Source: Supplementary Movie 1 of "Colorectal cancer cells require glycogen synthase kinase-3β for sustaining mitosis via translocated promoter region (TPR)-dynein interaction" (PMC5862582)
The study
The authors inhibit the kinase GSK3β in human colorectal cancer cell lines, with the small molecules AR-A014418 or SB-216763 or with siRNA, and examine proliferation, the cell cycle and mitosis, including the nucleoporin TPR and the motor protein dynein.

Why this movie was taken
It is the control of a set of four movies; the other three show cells treated with each inhibitor or with GSK3β siRNA. These are live HCT116 human colon cancer cells, mock-treated (the caption does not specify the mock treatment), stably expressing GFP-centrin 2 (green), used as a centrosome marker. Single panel, green on black, laser-scanning confocal microscope, 60x objective. The methods say images were acquired 24 and 48 hours after treatment. The caption gives "time interval, 16 hr; display rate, 1 frame/3 min", probably about 16 h of filming with a frame every 3 min, but this is unclear and the file has fewer distinct frames than that implies. No clock or scale bar is visible in the frames supplied.

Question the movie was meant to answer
How do the GFP-centrin 2 signal and the cells carrying it behave over time without GSK3β inhibition?

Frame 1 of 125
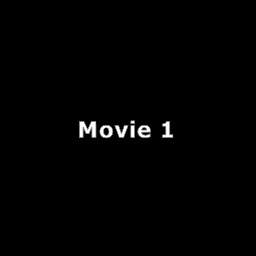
HCT116 cells are near-diploid human colon cancer cells that divide roughly once a day in culture. Each normally carries one centrosome in G1: a pair of centrioles wrapped in pericentriolar material that nucleates microtubules. Centrin 2 is a small calcium-binding protein in the lumen of the centrioles, so GFP-centrin 2 should mark each centriole as a tiny dot. A sizeable pool of centrin also lies free in the cytoplasm and nucleus, so the fusion protein may outline whole cells too.

The centrioles duplicate in S phase. As mitosis begins, dynein and kinesin motors help move the two centrosomes apart, and they become the poles of a bipolar spindle, while the cell rounds up and later splits in two. GSK3β is a kinase with many substrates, and other work links it to spindle microtubule dynamics and chromosome alignment. The study asks whether blocking it disturbs mitosis, perhaps through TPR and dynein. These mock-treated cells keep GSK3β uninhibited and supply the baseline of centrosome number, separation and division against which the treated cells will be judged.

The opening frame is only the title card, with no cells in view, so the starting cell-cycle stages and centrosome numbers are still unknown.

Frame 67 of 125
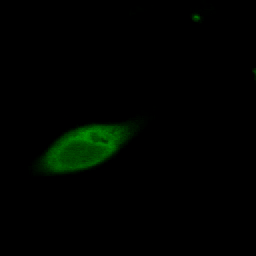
The HCT116 cell is in interphase, flattened on its substrate and drawn out into two tapering ends, with its nuclear envelope apparently intact. The evidence is a large oval nucleus that holds less GFP-centrin 2 than the cytoplasm around it. The fusion protein, about 47 kDa, is near the size at which passive passage through nuclear pores becomes slow, so the two compartments can stay unequal. In mitosis this boundary would be lost and the cell would round up.

Small pockets beside the nucleus exclude the reporter and are probably vacuoles or other membrane-bound organelles. Most of the visible GFP-centrin 2 is the diffuse pool. No centriole dot stands out, perhaps because the centrosome lies outside this confocal section or is masked by abundant soluble protein. Centrosome number, and whether the cell is in G1, S or G2, therefore remain unknown. Two small distant signals may be bits of other cells or fragments, but cannot be called this cell's centrosomes.

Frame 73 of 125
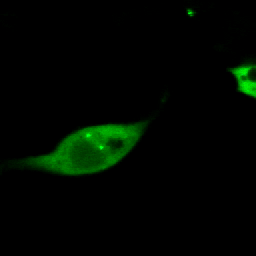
The cell's centrosome is now visible and its two GFP-centrin 2 bodies have moved apart while the nucleus stays intact. They first appear clearly as a touching pair at the nuclear edge facing the vacuole-like pockets, then resolve into two dots, pause, and end about half a nuclear width apart. Because they easily outshine the soluble pool, the centrosome was probably out of the confocal section earlier rather than masked.

The dots could be mother and daughter centrioles that have lost their tether in G1, or two duplicated centrosomes, each an unresolved centriole pair, parting in G2. Microtubule motors could drive either. The still-excluded nucleus and elongated shape argue against mitosis.

The cell also shows a long process on the side away from the pockets and a thinner one opposite, suggesting spreading or migration, although a focus shift may have revealed part of them. One distant signal proves to be a neighbouring cell, with more reporter and its own vacuole-like pockets. The other briefly resolves into about three tight dots, so it is probably the centrioles of another cell whose cytoplasm is too dim or too far from the section to see.

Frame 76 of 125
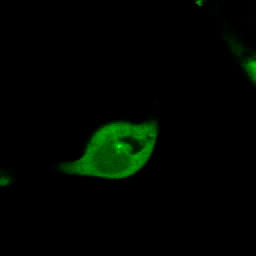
The cell is shifting its body toward the pocket side and drawing in its processes while still in interphase: the nucleus advances by over half its width and still excludes GFP-centrin 2. The pocket-side process first fills out, then shortens. The opposite one ends in a spread foot, then loses its visible link to a remnant there, probably a stretched tail thinning or leaving the focal plane. Actomyosin contraction and weakening adhesion could explain this. Early mitotic rounding is possible, but the nuclear boundary gives no support for it.

The wide centrosome separation does not stay visible. The outer GFP-centrin 2 body dims in place and disappears, while the one at the nuclear edge persists, briefly broadens like a close doublet, then looks like one dot. The outer body may have left the section or rejoined its partner. In other cultured cells, a G1 daughter centriole roams while its mother stays central, which fits; but a doublet could also be a duplicated pair, so G2 remains open.

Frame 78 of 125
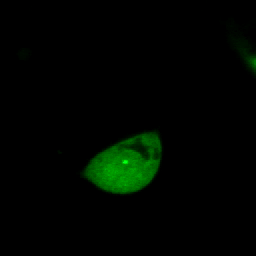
The HCT116 cell is probably entering mitosis: the barrier between nucleus and cytoplasm appears to fail as the cell rounds up. GFP-centrin 2, until now kept low in the nucleus, first nearly evens out across it, then becomes as strong there as in the cytoplasm, or slightly stronger. Nuclear-pore disassembly and envelope breakdown, driven by CDK1 in other human cells, would let the soluble pool mix like this. The nucleus slipping out of the section as the cell thickens could look similar, and condensed chromosomes cannot be seen here.

The cell also withdraws its long process to a short point and becomes a plump teardrop, consistent with loosening adhesion and cortical actomyosin tension. The earlier retraction, read mainly as migration, now looks more like the start of rounding, which favours two duplicated centrosomes over G1 centrioles.

One compact centrosomal signal lies over the former nuclear area. No definite second pole is visible, so a bipolar spindle remains unproven.

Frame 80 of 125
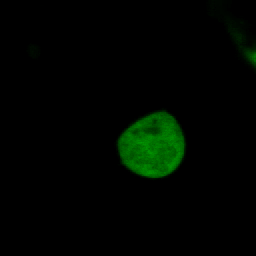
The HCT116 cell completes most of its mitotic rounding, probably in prometaphase. It pulls in the remaining point, which first blunts, leaving a small remnant nearby that may be the end of a retraction fibre, and then becomes nearly circular. In other animal cells, adhesion disassembly, cortical actomyosin tension and osmotic pressure drive this rounding and make room for the spindle.

GFP-centrin 2 remains mixed through the former nuclear area, supporting envelope breakdown, but faint, irregular darker patches now appear there around a slightly brighter centre. These may be condensed chromosomes excluding soluble reporter, perhaps gathering around a forming spindle. A nucleus passing obliquely through the section could also give weak contrast, so the stage is provisional.

The vacuole-like pockets shrink and blur, probably because they shift out of focus as the cell thickens. No centrosomal dot is visible after the start of the interval; the poles probably lie above or below this section, so bipolarity cannot be judged.

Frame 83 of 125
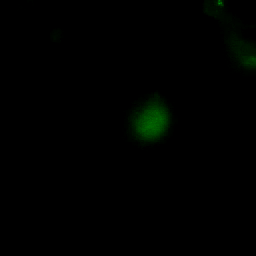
The rounded HCT116 cell is probably still in mitosis, but it is leaving the imaged section, so its progress is hidden. Its profile stays nearly full-sized at first, then falls to well under half its area while the edge blurs and the soluble GFP-centrin 2 dims. Apoptotic shrinkage should concentrate the reporter and often causes blebbing, and neither is seen. The section more likely now grazes one end of a nearly spherical cell.

The profile also shifts toward the pocket side, where a faint point extends. This may be a retraction fibre, which in other rounded mitotic cells keeps contact with the substrate. If so, the section may lie nearer the cell's base, though this is a guess.

The pockets disappear and the darker patches fade, so prometaphase is neither confirmed nor excluded, and no spindle pole is visible. A distant neighbour shows a tight cluster of bright GFP-centrin 2 dots in one lobe, probably its centrioles and perhaps the same cluster glimpsed alone before this cell rounded. This cell's own dot was also bright as it rounded, so its missing poles more likely lie out of plane than lack the reporter.

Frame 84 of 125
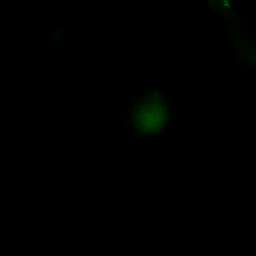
The rounded HCT116 cell shows no new mitotic step. Its soluble GFP-centrin 2 dims by roughly a further third to half, while its blurred profile keeps about the same size and shifts slightly toward the pocket side. No spindle pole, chromosome-like dark patch or cleavage furrow is visible, so whether it is still in prometaphase or has moved on is unknown.

The neighbouring cell helps explain the loss. Its diffuse reporter fades too, yet its centriole cluster stays bright and sharp, now looking like two or three closely spaced dots. Bleaching or a weaker laser should have dimmed those dots as well, so the confocal plane has probably shifted relative to both cells, rather than the rounded cell alone moving out of it as the last note implied.

The rounded cell's point persists and is somewhat fuller, which fits a remaining adhesion or retraction fibre near its base, though this is still a guess.

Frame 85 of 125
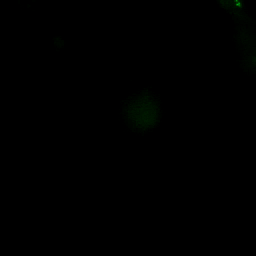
The rounded HCT116 cell gives no sign of moving through mitosis. It stays a single, nearly circular body with no furrow or second daughter, so division has not visibly begun, but its spindle poles and chromosomes are still hidden. Its soluble GFP-centrin 2 falls to well under half, too little signal to judge chromosome-like exclusion. Because the width barely shrinks, loss of focus explains this better than a cell shrinking or dying, although reporter leaking through a damaged membrane cannot be excluded.

The neighbouring cell again supports a plane shift, since its cytoplasm and the isolated fragment fade while its centriole dots remain distinct. Its upper body and those dots also move together away from the rounded cell, while its other visible end stays put. The centrioles are thus carried with the cell body, probably held near the nucleus by microtubules during migration. The rounded cell edges the opposite way, which argues against simple stage drift. Its point persists faintly, consistent with a remaining attachment.

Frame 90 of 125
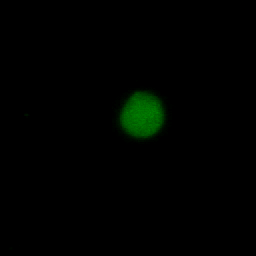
The HCT116 cell is intact and still undivided, so the long fade was a loss of focus and not death. Its soluble GFP-centrin 2 first falls almost to nothing, then returns far brighter in a single step. A cell could not resynthesise that much protein so quickly, so the section has probably moved back into it. This makes reporter leakage through a damaged membrane, left open in the last note, very unlikely.

The profile is nearly circular with one slightly flattened side, and its attachment point is no longer visible. It has only about half the area it had when the cell finished rounding, and its rim is softer, so the section probably cuts a cap and not the middle. GFP-centrin 2 fills this cap evenly, which says little about the nuclear envelope. No furrow or second daughter is seen, consistent with continued mitotic rounding, but the chromosomes and spindle probably lie outside the section.

The neighbour fades as focus is lost while its centriole cluster moves toward the edge of the field, and it has not returned. The centriole reference is therefore gone, probably through both migration and focus.

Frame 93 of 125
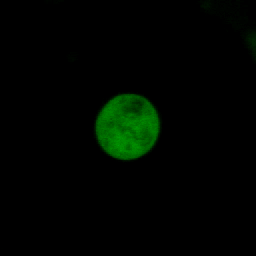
The HCT116 cell is still rounded and undivided, and its chromosomes may be gathering across its middle. A broken band that excludes GFP-centrin 2 crosses the cell, with brighter reporter on either side. This fits chromosomes lying between two spindle halves, in prometaphase or near metaphase. The band is weak and patchy, however, and scattered organelles cut at different levels could look similar. It changes angle between frames, but the broadest reporter-rich zone stays opposite the pocket near the cortex, so the spindle has not clearly rotated. No pole is visible, and bipolarity remains unproven.

The darker pocket is probably the vacuole-like cluster returning to view. The profile roughly doubles in area, gains a sharp rim and then holds steady, too fast for growth, so the section has moved from the cap to near the cell's middle. At this level the reporter still mixes through the centre with no smooth nuclear outline, which supports an open nuclear envelope better than the even cap did. Blurred signal from other cells also reappears.

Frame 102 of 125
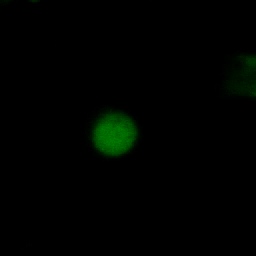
The HCT116 cell remains rounded and undivided, and it shows what is probably one of its spindle poles. A bright GFP-centrin 2 dot lies between the cell's middle and the cortex opposite the vacuole-like pockets. It leaves the section and then returns three frames after its first appearance, at nearly the same place in the cell, so it is a lasting structure and not a passing speck. It sits at the edge of the zone where soluble reporter stays brightest. Beyond it, a broad, uneven zone poorer in reporter lies across the middle, where chromosomes would sit if this pole were attached to them. The rounded cell thus still has centriolar GFP-centrin 2 and one pole holding its side, but no partner dot appears. A tilted spindle could keep the second pole out of the section, so bipolarity is not proven.

The central zone breaks into shifting patches while the pockets stay on the same side. An aligned plate is therefore uncertain: unaligned chromosomes, or different levels through chromosomes and organelles, fit as well.

The profile finally loses about half its area and its internal detail, with a blurred edge but no furrow. The section has probably slid toward a cap, hiding any further mitotic progress.

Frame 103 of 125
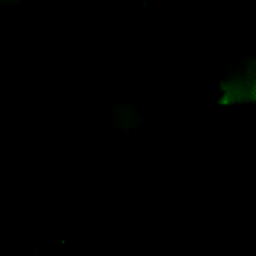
The rounded HCT116 cell has almost left the imaged section, so this interval says little about its progress through mitosis. Its soluble GFP-centrin 2 drops in one step from a solid disc to a barely detectable haze, while a neighbouring cell at the edge of the field comes into sharper view with a pointed, locally brighter corner. That corner is probably a spread, adherent margin. If so, the plane has dropped toward the substrate, beneath most of the rounded cell, which would explain the fade without death or leakage.

The haze lies about a third to half a cell diameter from the cell's previous centre, and a second, much fainter patch appears roughly one diameter farther in the same general direction. These could be two out-of-focus daughters, but also a cell that has moved and left a remnant or lies near another cell. With no furrow or midbody visible, division cannot be claimed.

Tiny sharp signals elsewhere, including a close pair, could be centrioles or fragments and cannot be assigned to this cell.

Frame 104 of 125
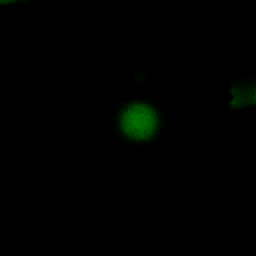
The HCT116 cell is still rounded, with no sign of division. Its soluble GFP-centrin 2 jumps from a haze to a strong, single, nearly circular disc, too fast for new synthesis, so the confocal section has re-entered the cell. The neighbour's locally bright corner dims and its edge draws back in the same step. These opposite changes support the last note's idea that the plane had dropped toward the substrate, and suggest it has now risen.

The much fainter second patch stays about one cell diameter away and barely brightens. That weakens the two-daughter reading: it is more likely a remnant or part of another cell, although a daughter lying at a different height is not excluded.

The disc fills evenly and fades gradually at its rim, as expected if the section crosses a cap rather than the middle. The absence of a nucleus, chromosome-like patches, furrow or centrosomal dot therefore cannot tell us whether the cell remains in prometaphase or has advanced.

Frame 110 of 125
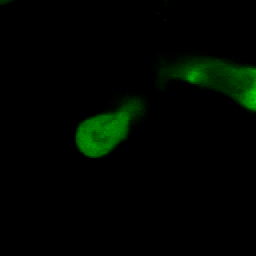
The HCT116 cell is probably dividing at last. Its profile first widens as the section returns toward the middle, then it becomes oval and stretches into a bar with a shallow waist on both sides. Width falls as length grows, so this is a real shape change, as expected when anaphase spindle elongation and an actomyosin ring begin to split a rounded cell. It then forms a sharply outlined body joined by a narrow neck to a dim, blurred lobe. The lobe may be the second daughter tilting out of the section, but a cell leaving mitosis undivided and sending out a protrusion could look similar. No separated chromosome masses or poles are visible; the irregular reporter-poor patch in the larger body could be chromatin, a reforming nucleus or the vacuole-like pockets.

The neighbour comes into view with a long process, concave edges and fine branched fibres at its tip, suggesting adhesion and spreading. The faint patch noted earlier lies against this tip, so it probably belonged to the neighbour, not to a daughter.

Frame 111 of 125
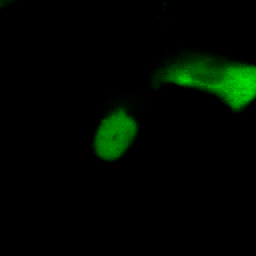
The HCT116 cell is probably still dividing, but only one half remains clearly in the section. The neck disappears and the lobe fades to a trace, leaving one oval body with a small point on the lobe's side. This body is about as bright and sharp as the earlier waisted bar but has under two-thirds of its area, as expected if one daughter is in view and the other has tilted out of focus. A protrusion drawn back into an undivided cell is possible but fits that loss of area less well. No midbody or pole is visible.

The reporter-poor patch shrinks to a spot, too small here for a whole nucleus; it may be a vacuole-like pocket or the edge of a larger structure. Otherwise GFP-centrin 2 is even, so a reformed nucleus is not evident.

The neighbour's body, bright patch and process tip all advance toward this cell, which itself moves the opposite way, so migration explains this better than stage drift. A dim zone between the patch and thicker body may be its nucleus excluding reporter, or simply a thinner region. Its brightening is probably a focus change.

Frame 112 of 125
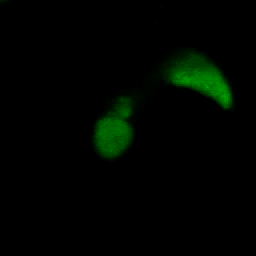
The HCT116 cell again shows a second body: a small lobe on a narrow neck, on the side where the earlier lobe faded, while its main body becomes nearly circular. The return suggests a lasting structure that had partly left the section, rather than a withdrawn protrusion. In this section the lobe has only about a quarter of the main body's area, but the main body is itself only about half the area of the earlier waisted bar, so the lobe is probably the edge of a tilted second daughter. A bleb is not excluded; in other cells, cortical tension drives blebs late in division and also during apoptosis. No midbody or paired nuclei are visible, so cytokinesis remains unproven. The reporter-poor spot has almost gone, consistent with a small pocket or a changed level.

The neighbour becomes a compact crescent: its rear draws into view while its front bright patch barely moves. This is probably rear retraction by actomyosin, though a focus change may contribute, since its process tip fades too. Its dim middle zone fills in, weakening the nucleus reading.

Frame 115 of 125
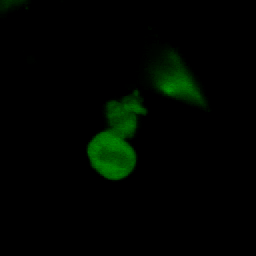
The HCT116 cell has probably divided into two daughters that are still touching. The lobe quickly fills out into a second body, at first roughly three-quarters the area of the main one, with a narrow waist between them. A small bleb is now much less likely than a daughter, and the lobe's small size earlier was probably a sectioning effect. Whether a cytoplasmic bridge persists is unclear, and no midbody is visible.

The larger body develops a growing, reporter-poor oval lying across the line joining the two bodies. Telophase chromatin, or a nucleus re-forming its envelope and holding GFP-centrin 2 out again, would sit this way, although a changed section contributes. The smaller body shows no clear nucleus, so equal chromosome segregation is unproven, and no centriole can be confidently assigned to either.

The smaller body later gains irregular projections toward the neighbour. They may be its own first re-spreading after mitosis, blebs, or an overlapping fragment that lay just beyond it moments earlier. The neighbour narrows and shifts toward the pair.

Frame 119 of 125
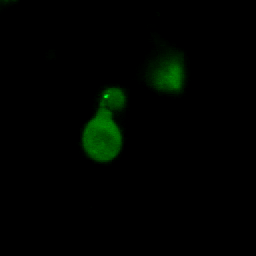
The HCT116 cell has very probably split into two daughters, since the smaller body now shows a centrosome of its own. A bright GFP-centrin 2 dot appears at its outer part and stays as the body changes shape, making a simple bleb unlikely. It is probably the inherited centriole pair, unresolved here.

The larger daughter appears to be re-forming its nucleus. Its reporter-poor oval persists and becomes kidney-shaped, notched on the side away from its sister. In other cells, telophase chromatin often curves around its spindle pole in this way. No dot marks that pole, so one centrosome per daughter is not shown. The nucleus then blurs, probably through a section change.

The smaller daughter's irregular outline shifts repeatedly, then becomes a small, dim sphere. Cortical blebbing that settles would fit, though cell damage remains possible, and it still shows no clear nucleus. A narrow dark gap appears between the daughters, but a broad neck later reaches across from the larger one, so abscission is unproven.

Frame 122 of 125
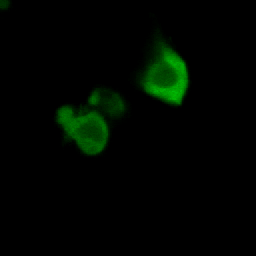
The HCT116 daughters now look like two cells returning to interphase, each having shown its own centrosome, as expected of a bipolar division. After the smaller daughter's dot leaves the section, a bright GFP-centrin 2 dot appears at the larger one's outer cortex, roughly opposite its sister. This is near where the notch in its nucleus suggested a pole, although the two dots are never seen together.

The larger daughter's nucleus then becomes a sharper, larger oval that excludes the reporter, consistent with a resealed envelope and chromatin decondensing. A lower focal plane probably contributes, since the neighbour sharpens too and reveals a clear interphase nucleus.

The larger daughter also loses its neck toward its sister and extends a lobed process with fine fibres on another side, probably re-spreading on the substrate. A dark gap separates the daughters, but a thin bridge could remain out of plane. The smaller daughter's broad dim interior may be a nucleus or just blur.

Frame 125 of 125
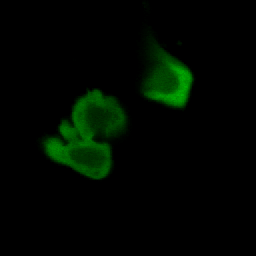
The division has produced two daughters that each hold an interphase-like nucleus. The daughter that looked smaller fills out to about its sister's size and reveals a broad oval that clearly excludes GFP-centrin 2, so its small size and missing nucleus were probably sectioning effects. Two nuclei of roughly similar size fit chromatin going to both cells, though DNA is unlabelled and equal segregation is unproven.

Both daughters are actively remodelling their edges. One extends a finger, replaces it with rounded lobes, then becomes rounder with small projections; the other broadens its process, which ends as separate lobes. Actin-driven re-spreading with some blebbing is likely, with focus changes contributing.

A narrow strip of reporter now joins the daughters, so the gap in the last note did not show abscission. It may be a cytoplasmic bridge or simply two touching edges. No centriole dots are visible at the end. This control cell thus rounded up and probably divided in two, but its spindle was never clearly seen.

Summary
A dividing cell must part its duplicated centrosomes, open its nuclear envelope, build a bipolar spindle and split. GFP-centrin 2 marks centrioles, and its soluble pool also shows cell shape and the nuclear barrier. Times are frame numbers because there is no clock; only frames 67–125 show cells, about 3 h if one frame is 3 min.

At frame 67 the HCT116 cell was spread, with a nucleus that excluded the reporter. Two centrosomal dots appeared touching at frame 70 and had parted by frame 73, though the separation did not stay visible. Around frames 77–78 the reporter entered the nuclear area, probably as the envelope broke down, and by frame 80 the cell had rounded. Focus changes hid much of frames 82–91 and 100–107. In between, reporter-poor patches across the middle and one probable pole, seen at the same place in frames 95 and 98, hint at chromosomes and a spindle. The cell elongated and developed a waist in frames 108–109; one half then tilted out of focus, and two bodies were clear from frame 113. By frame 125 both daughters had reporter-excluding nuclei and were remodelling their edges, still touching or joined by a narrow strip.

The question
The movie answers it partly. Without GSK3β inhibition, one cell rounded up (frames 76–80) and very probably divided into two daughters with interphase-like nuclei (frames 113–125). GFP-centrin 2 showed two bodies parting before rounding (frames 70–73), one probable pole in the rounded cell (frames 95 and 98), and one dot in each daughter at different moments (frames 118–119 and 120). This fits bipolar division with one centrosome inherited per daughter. However, both poles were never seen together in mitosis, and neither centriole number, chromosome alignment nor abscission is established. About 30 frames separate apparent envelope breakdown from elongation. At 3 min per frame that is roughly 90 min, against a median of 30 min from envelope breakdown to anaphase in parental HCT116 cells elsewhere [PMC5087681]. The interval may be wrong, or this cell slow, perhaps from light exposure. One cell cannot define normal behaviour or show what GSK3β does.

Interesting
1. The soluble GFP-centrin 2 acts as a barrier reporter, mixing into the nuclear area around frames 77–78 and excluded again in one daughter from about frame 115 and in both by 125. The mixing is clear, though its cause is only probable. Other work links centrin 2 to nuclear pores and finds that its XPC partner draws it into the nucleus [PMC3737541], so exclusion may reflect transport or binding as well as size. Compare with inert GFP of similar size, plus an envelope marker and export inhibition.

2. The two centrosomal bodies parted, then one disappeared (frames 70–75), only a few frames before the nuclear barrier failed. That timing favours duplicated centrosomes separating in late G2 or prophase over roaming G1 centrioles. In other human cells such separation is reversible, with centrosomes drawn back under the nucleus [PMC7262599], which could explain the loss; so could one body simply leaving the section, and my confidence is low. Fast z-stacks with pericentrin and a cell-cycle reporter would decide.

3. The daughters formed lobes and irregular projections (frames 115–125), and one remodelled strongly before its nucleus was visible. This could be late-mitotic blebbing, re-spreading or mild damage; the shape changes are clear, their cause is not. Image actin and membrane in 3D, lower the light dose, and test myosin or Arp2/3 inhibition after anaphase.

